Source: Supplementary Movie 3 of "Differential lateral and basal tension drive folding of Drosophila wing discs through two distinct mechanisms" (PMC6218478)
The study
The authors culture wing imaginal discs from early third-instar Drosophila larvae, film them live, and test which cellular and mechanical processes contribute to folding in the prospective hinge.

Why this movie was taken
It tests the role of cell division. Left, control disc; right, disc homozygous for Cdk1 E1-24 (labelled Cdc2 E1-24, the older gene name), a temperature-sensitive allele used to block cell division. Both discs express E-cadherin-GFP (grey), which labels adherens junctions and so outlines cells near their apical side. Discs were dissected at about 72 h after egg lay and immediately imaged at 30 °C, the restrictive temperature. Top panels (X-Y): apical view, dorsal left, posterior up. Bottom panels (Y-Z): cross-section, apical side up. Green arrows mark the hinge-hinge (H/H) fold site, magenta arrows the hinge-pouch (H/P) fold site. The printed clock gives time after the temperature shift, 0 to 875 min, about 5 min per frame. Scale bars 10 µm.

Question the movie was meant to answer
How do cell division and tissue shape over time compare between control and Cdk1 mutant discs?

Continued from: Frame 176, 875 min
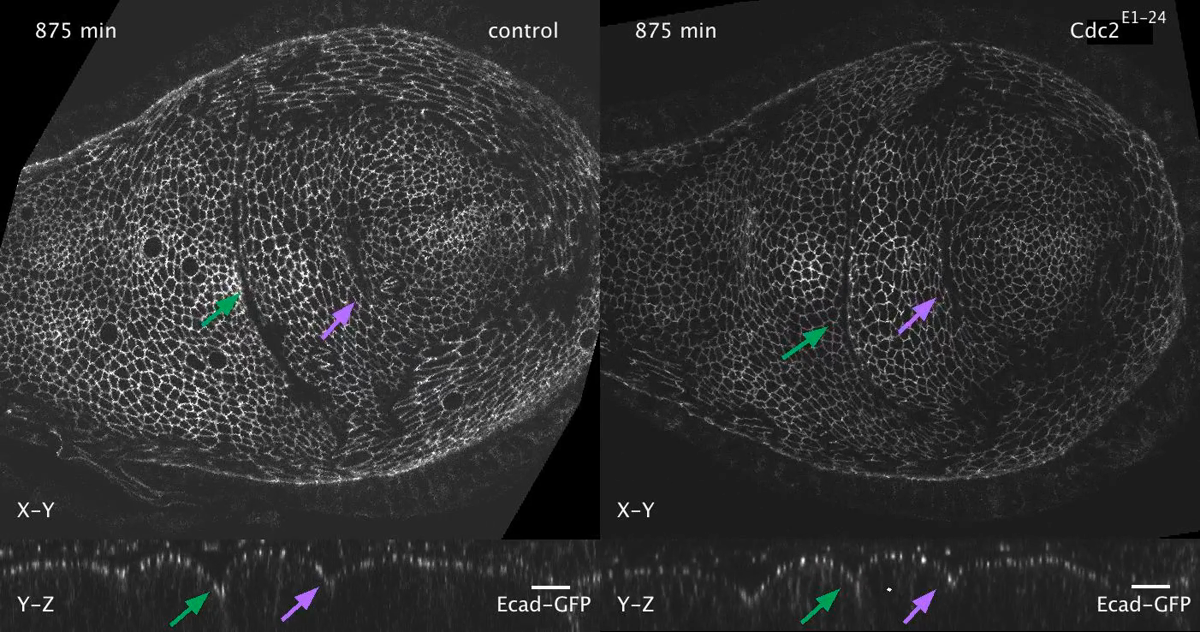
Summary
The wing disc epithelium folds when cells at set positions carry their apical junctions basally while their neighbours stay at the surface. At 0 min both sheets were continuous and essentially unfolded, and at 175 min both future hinge fold sites were still nearly level.

The control's H/H site dipped 2 µm from about 205 min, became a steep 5 µm notch by 285 min and lengthened into a continuous groove by 395 min, ending near 8 µm. Its H/P site dipped only briefly around 190 and 225–270 min, then held from about 370 min and stayed near 5–6 µm. Control cells rounded up for 10–15 min, pinched into two lobes and left two small apices throughout, more often from about 210–220 min.

The Cdk1 mutant showed no such rounding after the shift. Its H/P dip passed 2 µm for good at about 320 min and reached about 4.5 µm by 505 min. Its H/H site stayed near 2 µm until about 515 min, then dropped to 5 µm or more by about 605 min. Both folds remained at 875 min. Patterned changes in cell shape or tension probably drive them, but E-cadherin does not report force.

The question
The movie answers the question well for these two discs. For division, the control repeatedly shows cells rounding and pinching in two (for example 270–280, 350–360 and 710–720 min), whereas no mutant cell does so. Essentially complete arrest of mitosis is therefore likely, although E-cadherin does not show nuclei or DNA replication. Mutant apices also enlarge steadily, in hinge and pouch, while control pouch apices end no larger than they began, as expected if growth continues without division.

For shape, both discs make the H/H and H/P folds at matching positions. The mutant's H/P fold is as early and finally as deep as the control's. Its H/H fold is about five hours later and somewhat shallower at the end, about 6 against 8 µm. Ongoing division therefore appears unnecessary for starting, deepening or keeping either fold, but an effect on H/H speed or depth remains possible. One disc per genotype cannot settle this, and earlier divisions could matter.

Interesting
First, the mutant delay is confined to H/H, so the order of folds is reversed: the control forms H/H about three hours before H/P, whereas the mutant's H/P passes 2 µm some three hours before its H/H. Division or tissue crowding might assist one fold selectively, or the discs may differ in age. Confidence is moderate for the reversal in this disc and low for the cause. Test it by timing many staged discs and blocking division only in the H/H region, for example with *string* RNAi.

Second, the mutant has a notum-side dip from the start that deepens steadily from about 3 to 7 µm, while the control gains a 3 µm dip at a comparable place from about 780 min. This is probably the notum–hinge fold, one of the three stereotyped folds of the disc (PMC6838681). Why it is ahead in the mutant while H/H is behind is unknown. Confidence is moderate; landmark reporters and a larger sample would test it.

Third, mutant hinge apices widen from about 5 to 8 µm² and pouch apices from about 4 to 5.5 µm². Because the pouch enlarges too, cell growth without division is more likely than stretching over the arched hinge alone. Confidence is good for the widening and moderate for the cause. Membrane-labelled volume segmentation would separate growth from stretch, and junction ablation would test tension.

